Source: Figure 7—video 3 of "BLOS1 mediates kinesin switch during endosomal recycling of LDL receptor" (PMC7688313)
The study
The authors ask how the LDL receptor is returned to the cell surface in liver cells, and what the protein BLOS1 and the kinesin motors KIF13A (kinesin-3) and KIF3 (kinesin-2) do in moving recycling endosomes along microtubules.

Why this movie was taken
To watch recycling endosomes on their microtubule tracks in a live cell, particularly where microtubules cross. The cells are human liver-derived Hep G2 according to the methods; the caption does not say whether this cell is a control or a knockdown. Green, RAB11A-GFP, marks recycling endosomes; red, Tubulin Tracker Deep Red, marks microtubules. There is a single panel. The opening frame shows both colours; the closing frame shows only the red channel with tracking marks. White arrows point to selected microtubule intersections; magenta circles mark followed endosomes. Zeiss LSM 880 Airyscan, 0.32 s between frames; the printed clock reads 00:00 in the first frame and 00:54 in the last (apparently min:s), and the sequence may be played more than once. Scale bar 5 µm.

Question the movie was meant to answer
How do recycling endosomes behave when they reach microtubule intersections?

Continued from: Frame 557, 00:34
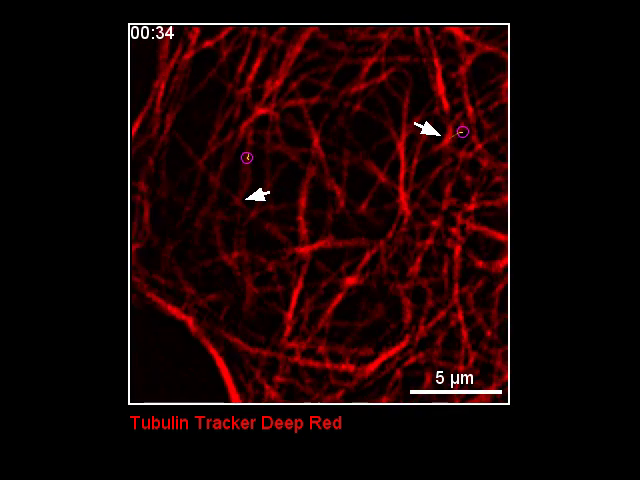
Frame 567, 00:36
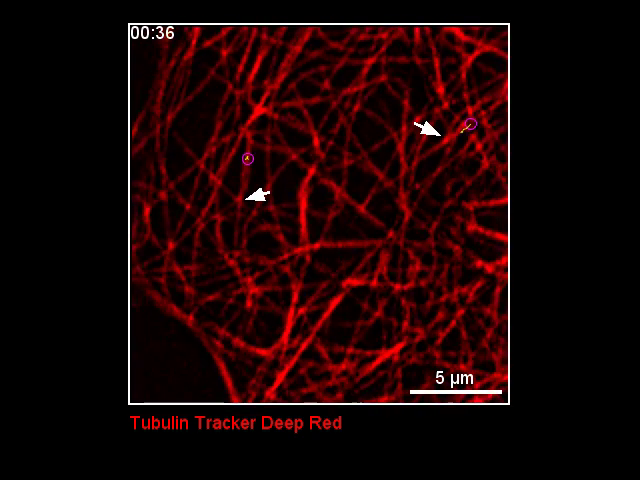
The first followed endosome resumes its reversal along the oblique microtubules, so its pause was a short break rather than a new arrest. It holds until about 00:35, then moves about 0.6 µm farther from the right arrowed intersection at close to 1 µm/s, which fits one motor team, possibly dynein, regaining a processive grip. The sharper view shows its path bending slightly onto a filament that runs obliquely back through the right intersection, supporting reversal, though a switch between near-parallel tracks is still possible. By 00:36 it reaches the steep filament I suggested as an obstacle without yet slowing; whether it gets across is not shown.

The second endosome jitters by about 0.2 µm and stays held, although its track toward the left intersection is now clear.

The lower diagonal bundle is bright again and fine filaments return cell-wide around 00:35, too abruptly for polymerisation. This supports defocus for the earlier dimming. Because the second endosome barely shifts meanwhile, the first one's movement is probably real transport.

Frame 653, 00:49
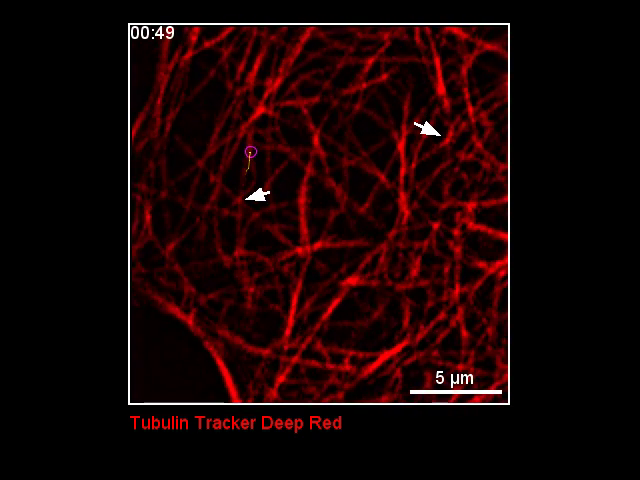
The second followed endosome leaves its long arrest, reaches the left arrowed intersection and reverses, and its microtubule track runs continuously throughout. It moves outward at roughly 0.5 µm/s, settles within about 0.3 µm of the crossing from 00:41 to 00:46, then retraces its path for about 2.4 µm at a faster 0.75 µm/s on average. A visible filament continues beyond the crossing, so running out of track is unlikely. Motors probably stalemated there until an opposing team, perhaps dynein, won.

The first endosome gets past the steep filament near which it had paused, covering only about 0.8 µm by 00:38, then speeding up and leaving the field just after 00:40. That crossing, or membrane gathered there, probably slowed it without holding it. The oblique filaments at the right intersection fade only afterwards, so their fading did not cause its departure.

In the lower right, the U-shaped loop becomes indistinct over several seconds while a long, steep filament emerges. The same exchange accompanied earlier focus drift, so refocusing probably explains most of it.

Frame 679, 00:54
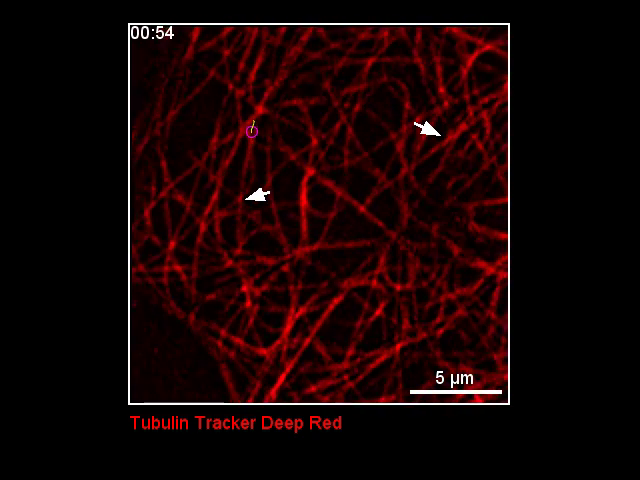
The second followed endosome completes its retreat from the left arrowed intersection, then stops and partly turns back before the unmarked junction it crossed earlier. After barely moving until 00:50, it covers about 1.6 µm in roughly 2 s, fastest at first (near 1 µm/s), and halts about 0.7 µm short of where the filaments meet. It then returns roughly 0.6 µm by 00:54, continuing after the 00:53 focus shift, so opposing motors probably re-engaged, although tether recoil is possible. Its filament remains visible on both sides, so loss of track is an unlikely cause.

At the right intersection, the oblique microtubules reappear, so the track outlasted the first endosome's departure. The lower-right U-shaped loop also returns and the steep filament fades, as expected from refocusing.

Together, the two followed endosomes show outward approach, arrest and inward reversal at marked crossings, with passage at an unmarked junction. Two endosomes cannot establish how common each outcome is, and the cell's condition is not stated.

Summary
RAB11A recycling endosomes in this liver-derived cell ride a dense microtubule mesh, alternating fast, probably motor-driven runs with long arrests. The authors' labelled copy of this recording marks the perinuclear and peripheral sides, so both followed endosomes approach their crossings outward and return inward. The first enters at 00:05, runs at nearly 1 µm/s, and stalls at the right arrowed intersection around 00:11. It jitters there until about 00:32, steps back 0.8 µm to a RAB11A cluster, pauses, then leaves the field just after 00:40. The second passes an unmarked junction before 00:17 in a stop-and-go run, but stops around 00:20 short of the left intersection. It resumes after 00:37, waits at the crossing from about 00:41 to 00:46, then retreats in two runs until about 00:52, meeting an oncoming RAB11A endosome near 00:50, and partly turns back by 00:54. Main tracks persist and filaments remain traceable beyond both crossings, so running out of track is unlikely; most apparent microtubule rearrangement follows focus. Kinesins outward and dynein inward probably alternate in control, but neither is labelled.

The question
The movie answers partly. At the two arrowed intersections, both followed endosomes arrest and then reverse inward: the first after about 21 s (stalled at 00:17, stepping back at 00:33), the second after about 5 s, with its later retreat shown at 00:53. A RAB11A tubule also withdraws about 0.6 µm toward the left crossing between 00:13 and 00:15. Crossings do not always block transport, because the second endosome passes an unmarked junction by 00:17 and an unfollowed one passes it outward around 00:48. A switch between near-parallel filaments cannot be excluded, and both followed endosomes overlap other RAB11A membranes for part of their paths. In a reconstituted system, dynein and kinesin-3 on one vesicle are enough to give pauses and reversals (PMC10662051), so a regulator is not required to explain them. Two selected endosomes cannot give outcome frequencies. The cell's condition is unstated, and neither motors nor track polarity is visible, so the movie does not show whether BLOS1, KIF13A or KIF3 determines the outcome.

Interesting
1. Pauses coincide with other RAB11A membranes. The second endosome halts where a branched, held tubule shares its path (00:20–00:37), then advances alongside it, and the first pauses in retreat against a cluster (00:33–00:35). Stalled membranes may delay other cargo; confidence is low to moderate, since a tether fits too. Two-colour cargo tracking could test whether stops cluster at such membranes, and laser cutting a tubule could test release.

2. One path carries traffic both ways. Near 00:50 the retreating second endosome and an oncoming one meet and probably pass each other. Confidence is moderate for the meeting, low for the passing, because they merge in the image. Photoactivated single endosomes, with plus ends labelled by EB1 and three-dimensional super-resolution, would show identity, polarity and filament spacing.

3. The first endosome's arrest ends in a sudden burst around 00:32 without visible track loss. This suggests a motor stalemate breaking or a tether letting go; confidence is moderate for the release, low for the cause. Labelled motors, acute dynein or kinesin inhibition, and actin disruption could separate these.

